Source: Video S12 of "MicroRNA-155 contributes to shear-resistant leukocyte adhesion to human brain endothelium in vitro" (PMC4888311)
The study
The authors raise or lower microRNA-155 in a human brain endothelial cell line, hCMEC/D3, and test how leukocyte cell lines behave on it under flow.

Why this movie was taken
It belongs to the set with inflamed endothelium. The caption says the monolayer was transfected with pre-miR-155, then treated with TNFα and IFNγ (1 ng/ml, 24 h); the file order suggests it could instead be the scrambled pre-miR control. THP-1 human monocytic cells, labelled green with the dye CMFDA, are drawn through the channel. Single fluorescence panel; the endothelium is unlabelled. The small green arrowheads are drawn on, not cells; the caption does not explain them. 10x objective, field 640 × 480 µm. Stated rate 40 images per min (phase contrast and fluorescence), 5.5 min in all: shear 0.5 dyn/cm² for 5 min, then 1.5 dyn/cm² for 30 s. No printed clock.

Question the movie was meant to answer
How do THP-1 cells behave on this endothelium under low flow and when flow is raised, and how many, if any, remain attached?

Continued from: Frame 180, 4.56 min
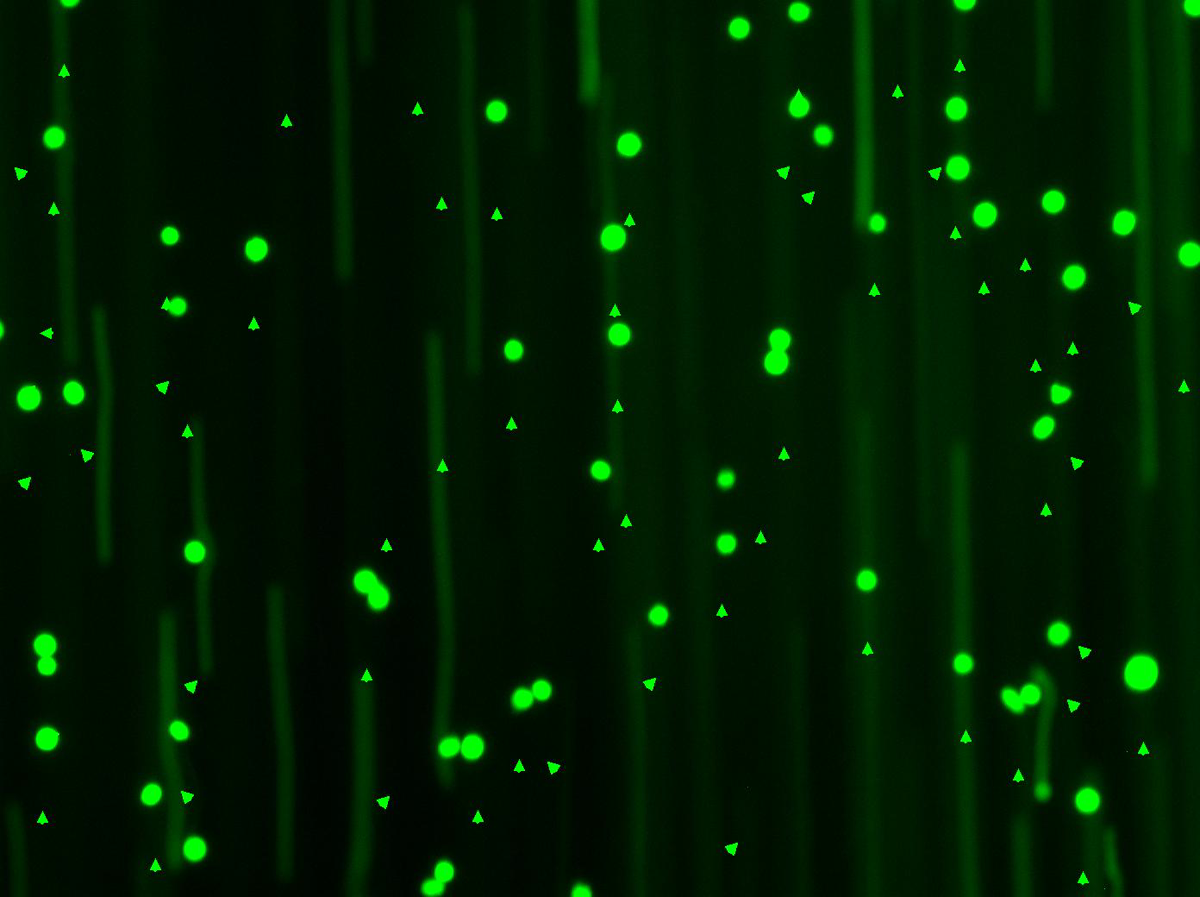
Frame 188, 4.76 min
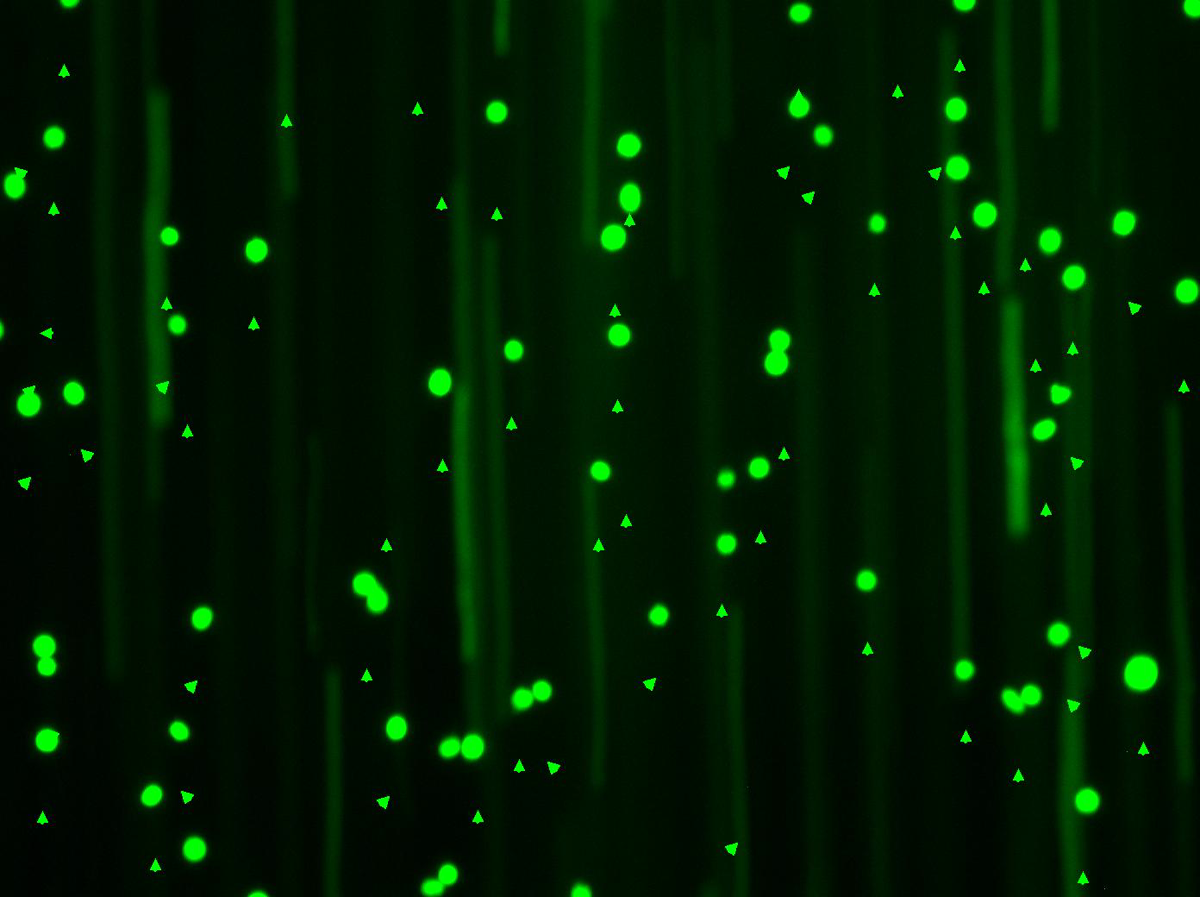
The endothelium is still capturing faster than it releases: six THP-1 cells arrive and one leaves, raising the count from about 58 to 63 in 12 s, with no sign of saturation or of the shear step. The earlier unproven smearing cell moved about 34 µm in 1.5 s and then ran out across the field's downstream edge, so it was never held here.

Capture mostly follows a braking course. One newcomer slid about 37 µm in 3 s and then barely shifted; another slid about 25 µm before nearly stopping, probably as integrin bonds accumulated. A third still moves unevenly at about 4 µm/s. One cell stopped just downstream of a resident, held for several seconds, then slipped about 15 µm away without dislodging it. Contact or the resident's wake may have slowed it, but did not secure it.

Some older holds are still turning over. One resident lurched about 31 µm and then re-held, while two others crept steadily about 20 µm, as expected of bonds breaking and re-forming. The lost cell also crept before disappearing. Most others stay put.

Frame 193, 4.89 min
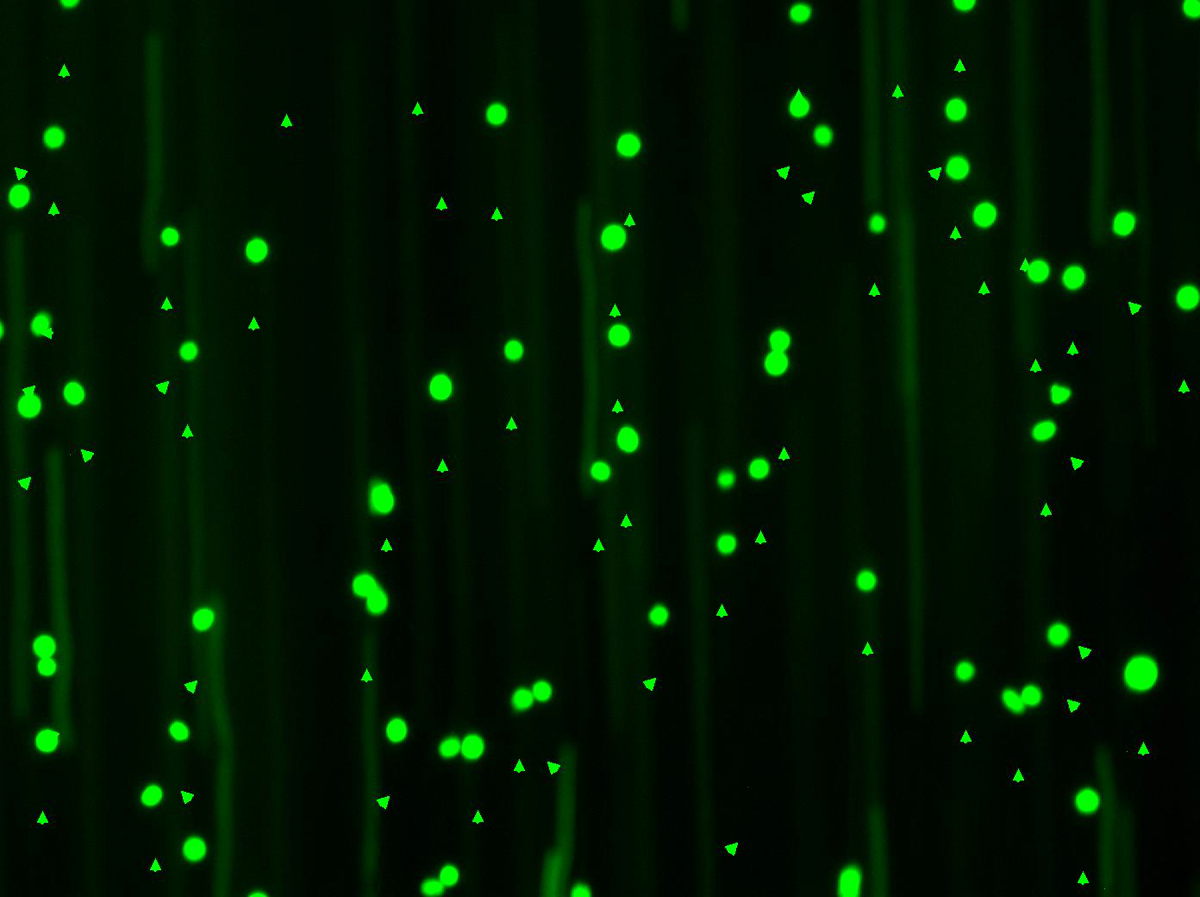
The endothelium keeps every THP-1 cell over these 8 s, and three arrivals raise the count from about 63 to 66. Two are insecure: one is seen only now, and another is sliding out of the field.

The clearest event is probably a failed hold followed by rapid recapture. A cell slid about 20 µm until it lay beside a resident, was gone 1.5 s later as one appeared about 105 µm downstream, and has barely moved for 4.5 s. The resident did not shift, so contact again failed to secure a cell.

The sliding arrival slowed from about 27 to 8 µm/s, then sped up to 18, as expected if bonds broke faster than they re-formed. A lobed arrival, perhaps a doublet, held for 1.5 s, then slipped 7 µm. One older cell slid about 17 µm, mostly in the first 3 s, and slowed to a creep, probably as integrin bonds accumulated. Most others stay put, with no sign of the shear step.

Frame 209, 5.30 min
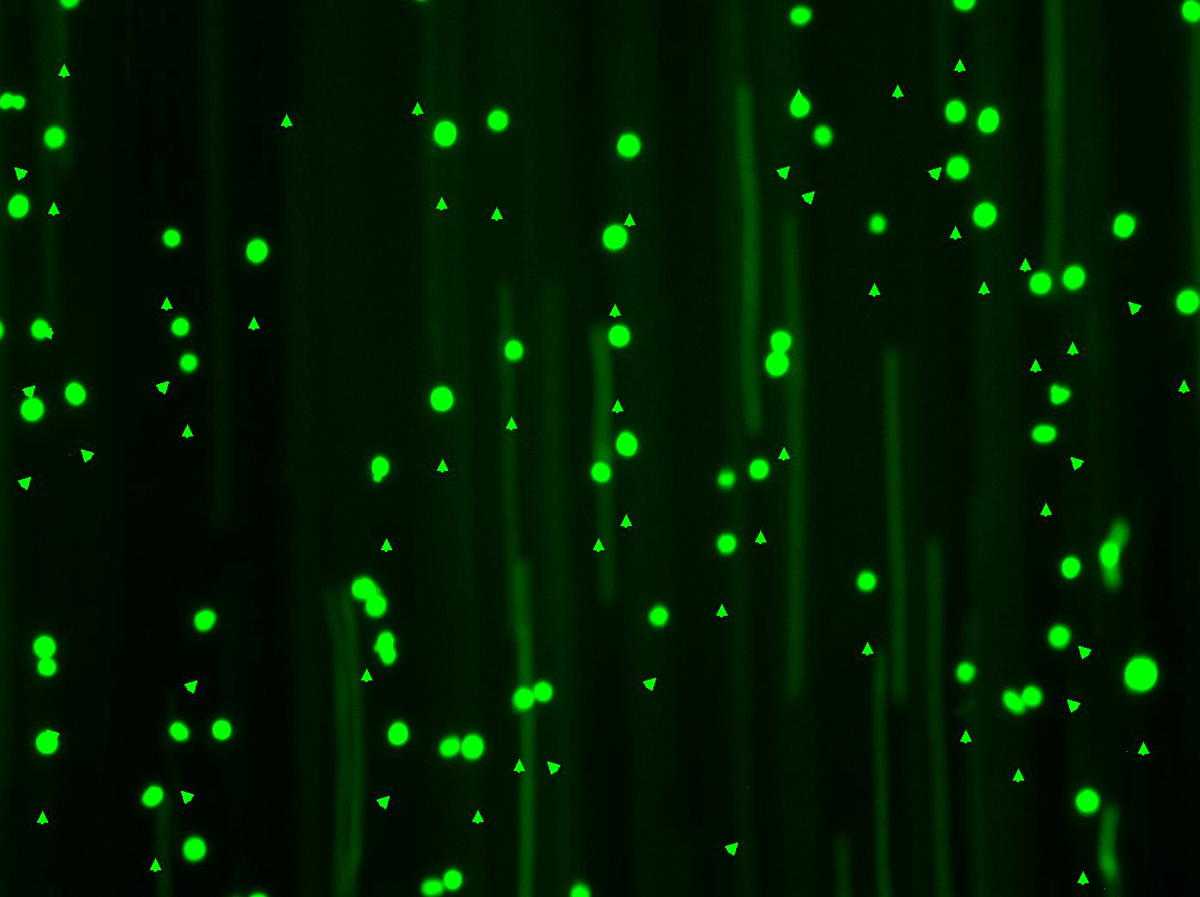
The endothelium keeps recruiting THP-1 cells at what still looks like low shear: seven arrivals raise the count from about 66 to 72 in 25 s, though the two latest have held for only 1.5–3 s. A smearing cell is excluded. The sole loss is the cell already sliding out of the field.

The lobed newcomer's hold failed: it was probably carried some 70 µm, stopped just downstream of a held pair, then crept about 10 µm while changing orientation. The pair did not move. The pair's wake or cell–cell contact may have helped, but integrin bonds to the endothelium could suffice. Another arrival slid about 23 µm in 3 s, then slowed and moved sideways away from a resident, which perhaps deflected it.

Most residents moved only a few micrometres. The shear step was due at 5 min, yet near-wall streaks are no longer than before, so this retention does not yet test bond strength. A large arrival has settled about 38 µm upstream of a previously unmatched arrowhead, supporting the marker interpretation.

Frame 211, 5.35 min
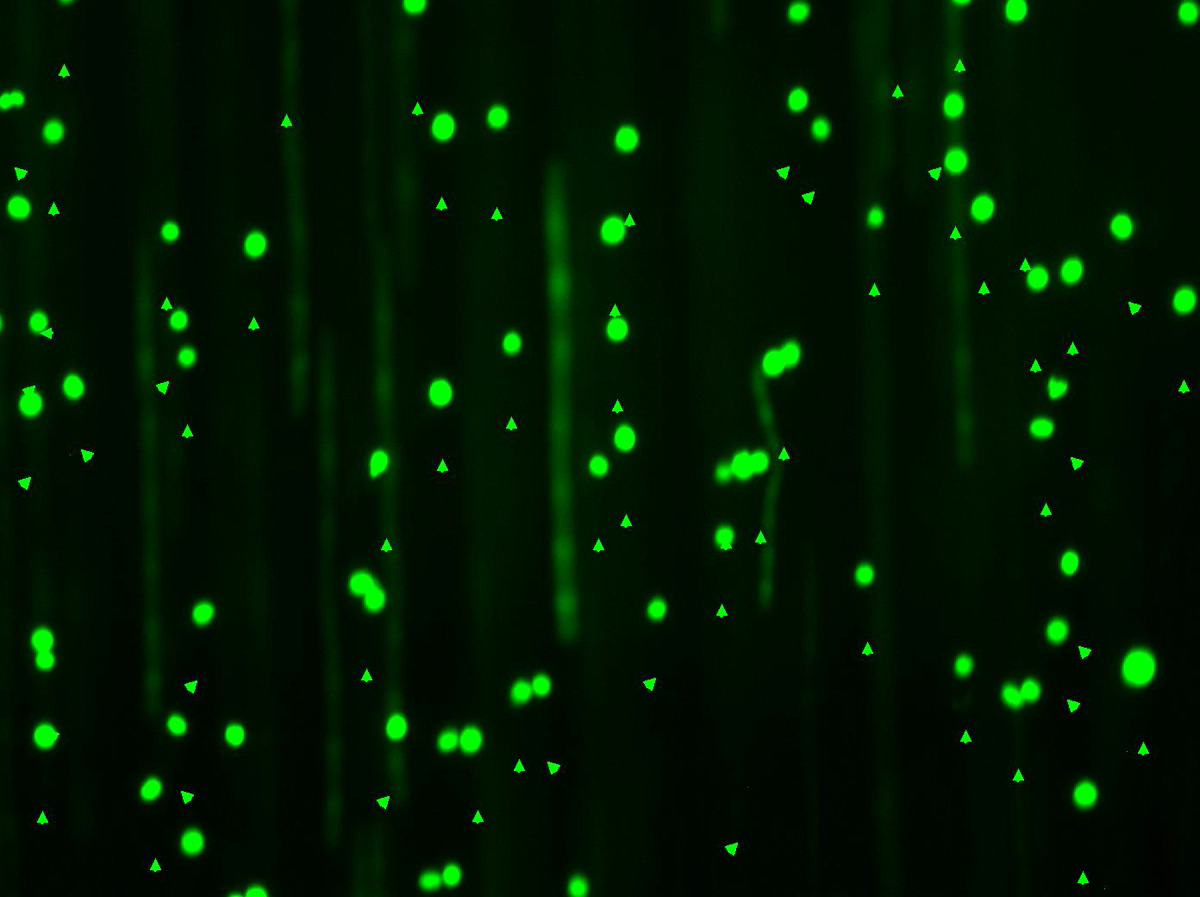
The endothelium keeps nearly all its THP-1 cells through a brief disturbance. Streaks from passing cells turn beaded, as if the stream pulses or the chamber is jolted; held cells blur and then shift together by about 4 µm, so that shared shift is the field moving, not crawling. Streak lengths stay within their earlier range, so the disturbance does not show that shear has risen, although it could come from the pump being adjusted.

Three arrivals and two losses leave about 73. Two of the arrivals stop at the upstream edge. The lobed newcomer beside the held pair is gone, so neither shelter nor its bonds secured it. The other loss is a cell that had landed beside residents only about 3 s earlier. Both had insecure or very young holds, while most others stay.

The third arrival slid about 16 µm and lodged between two residents, which probably blocked or bound it. Another cell traced a bent path around this trio without stopping, so attached cells can deflect passers-by as well as catch them. A nearby pair pivoted but held, probably because one partner stayed anchored by integrins. A cell that had arrived about 9 s before slid about 10 µm, then held.

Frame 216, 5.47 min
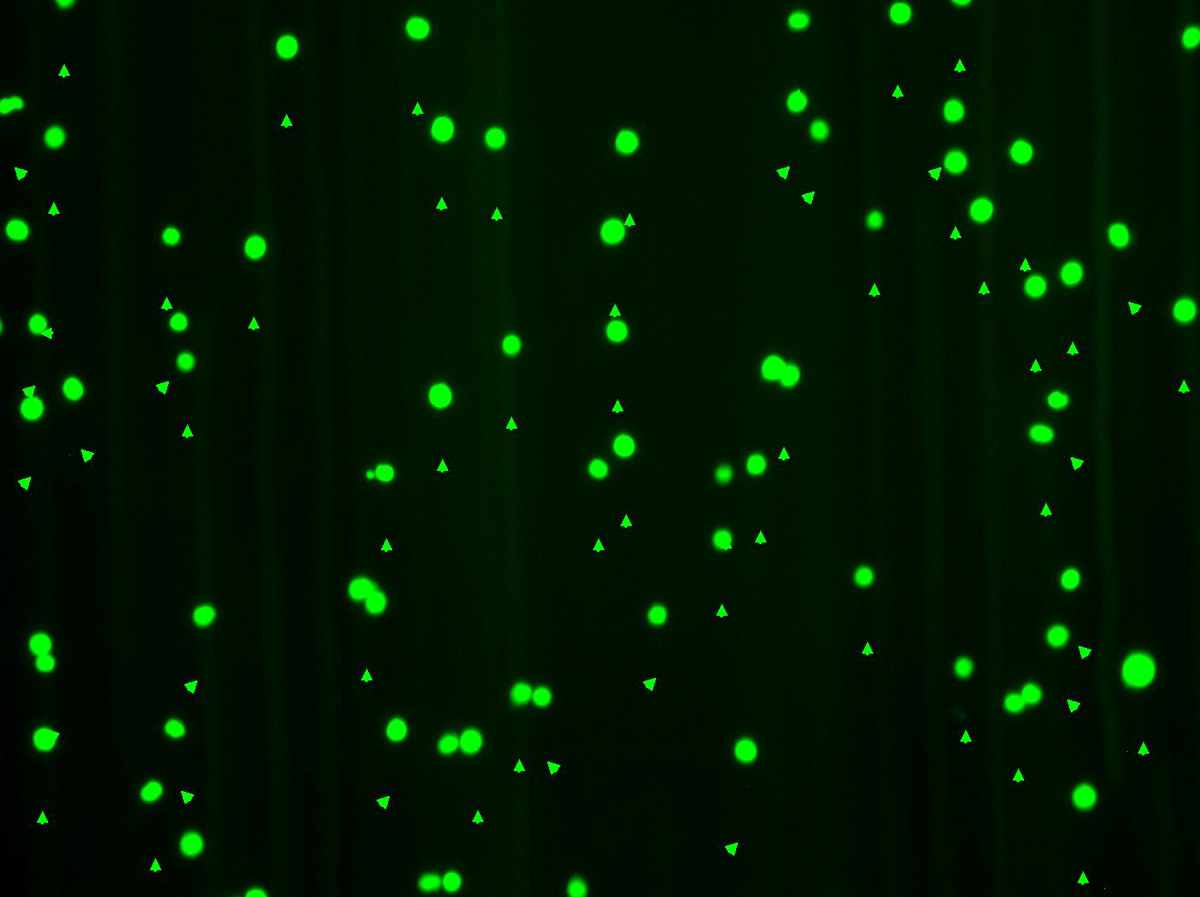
The endothelium holds nearly all its THP-1 cells, about 74, through what is more convincingly the shear step. In the last 4 s, passing streaks become fewer, about half as bright and often nearly field-long, as expected if faster cells leave less dye signal per point, though dwindling delivery would also dim them.

As the streaks change, a cell that had arrived only about 15 s before, and had slipped once already, breaks free, smears about 75 µm downstream and is lost. Another recent arrival slides about 60 µm in 3 s, then brakes to 3 µm/s. So the bonds that fail are young ones. The newcomer between two residents had already slipped out, so blocking did not secure it; it travelled about 130 µm, paused, then slid again. Neither resident moved.

Two new cells stop near the upstream edge. A few residents slip 9–13 µm and one pair swings around an anchored partner, but most barely move, consistent with firm integrin bonds tolerating brief extra drag. Longer resistance is untested.

Both newcomers now match previously empty arrowheads, suggesting these mark cells attached at the end.

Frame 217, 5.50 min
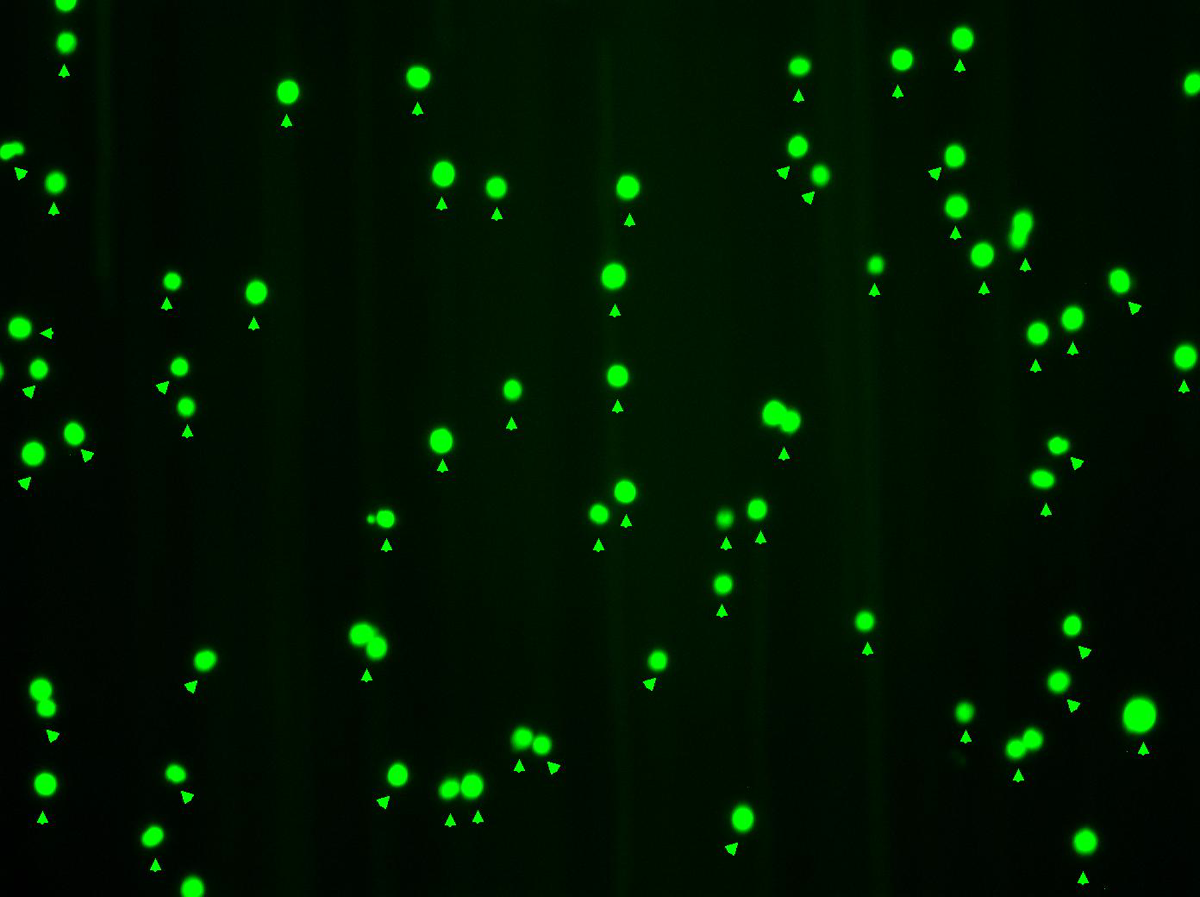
The endothelium holds on to almost its whole THP-1 population to the end: about 72 cells remain in view, and none visibly detaches in this last 1.5 s. Roughly four leave only because the field shifts about 24 µm, a displacement shared by nearly every cell and so not crawling.

Relative to that shared shift, one cell near the side margin slides about 27 µm and another about 12 µm, so a few bonds still give way under load. A third shifts about 13 µm and becomes two-lobed: a cell has landed on it, or a stacked doublet has swung into line with the flow. Most do not move, consistent with firm integrin adhesion.

Passing streaks stay faint and long, fitting raised shear, but the visible test probably lasted only seconds.

Arrowheads now sit directly beside most cells, so they mark those attached at the end; their earlier 40 µm offset reflected field position. Without the matched control, this strong retention cannot be attributed to miR-155.

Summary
This inflamed brain endothelium captures THP-1 monocytic cells when passing cells near its surface form bonds faster than flow breaks them. VLA-4–VCAM-1 and chemokine-activated LFA-1–ICAM-1 are likely contributors from other work: TNFα plus IFNγ raises VCAM-1 and CCL2 transcripts in hCMEC/D3 (PMC3849656), and VLA-4 dominates rapid THP-1 adhesion in force measurements (PMC3656870). Neither is visible here. No cells were attached at 0.00 min. At 1.27–1.96 min, CMFDA streaks showed cells passing without visible capture, so delivery was probably limiting. The first cell stopped at about 2.2 min; the count was about nine at 2.62 min, then about 24 at 2.85, 40 at 3.74, 63 at 4.76 and 72 at 5.30 min. A pause near 4.05 min was temporary, and capture showed no sustained saturation.

Many arrivals slid and braked within seconds before holding; others crept, lurched or were lost. Most held cells barely moved. A brief disturbance beaded the streaks at about 5.33 min; from about 5.40 min they became sparse, faint and often nearly field-long, probably marking the shear step. About 72 cells remained in view at 5.50 min; the latest departures were mostly from the field shifting.

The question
The movie answers partly. At low shear, THP-1 cells pass, slow, slide or creep, and mostly arrest; some release, and a few are probably recaptured. Attachment accumulates between about 2.2 and 5.30 min. Under apparently raised flow, nearly all remain: about 74 at 5.47 min and 72 in view at 5.50 min, with one clear detachment, of a recent arrival, and a few slips. At the end, 61 of 64 arrowheads lie within 20 µm of a cell, apparently marking the end-point count.

Resistance is less certain, because there is no clock or flow readout and only about 6 s of raised shear are visible. Companion THP-1 movies captioned as unstimulated end with only about 5 (control) and 15 (pre-miR-155) cells, so inflammation is probably a major reason for the accumulation here. The stimulated companion captioned as control ends with about 90. With captions possibly swapped and one field each, that difference cannot be assigned to miR-155.

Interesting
1. Some THP-1 cells disappear as one appears 105–150 µm downstream within seconds, close to the same flow line (3.44, 4.05, 4.56, 4.89 min). Released cells may stay near the wall, perhaps already activated, and re-bind. Moderately sure; identity is inferred. Test with faster imaging and two dyes, with or without VLA-4 or chemokine-receptor blockade.

2. THP-1 pairs form, pivot and sometimes travel together; by 3.74 min one tumbled about 50 µm intact. Cell–cell adhesion could aid recruitment or increase drag. Pair motion is clear, but contact-aided capture is doubtful: arrivals at 4.56 min settled away from residents. Test by comparing landings with random simulations and blocking PSGL-1 or L-selectin, after checking expression.

3. Firmly held cells coexist with creepers for minutes, and the largest cell or clump moved before stopping by 3.44 min. Losses near the end fell on cells that had arrived seconds before, so bond age may matter. Uneven endothelial ligands, integrin activation or cell size could also explain this. The heterogeneity is clear, its cause unknown. Test by tracking cells over VCAM-1/ICAM-1-stained endothelium alongside integrin-activation reporters.

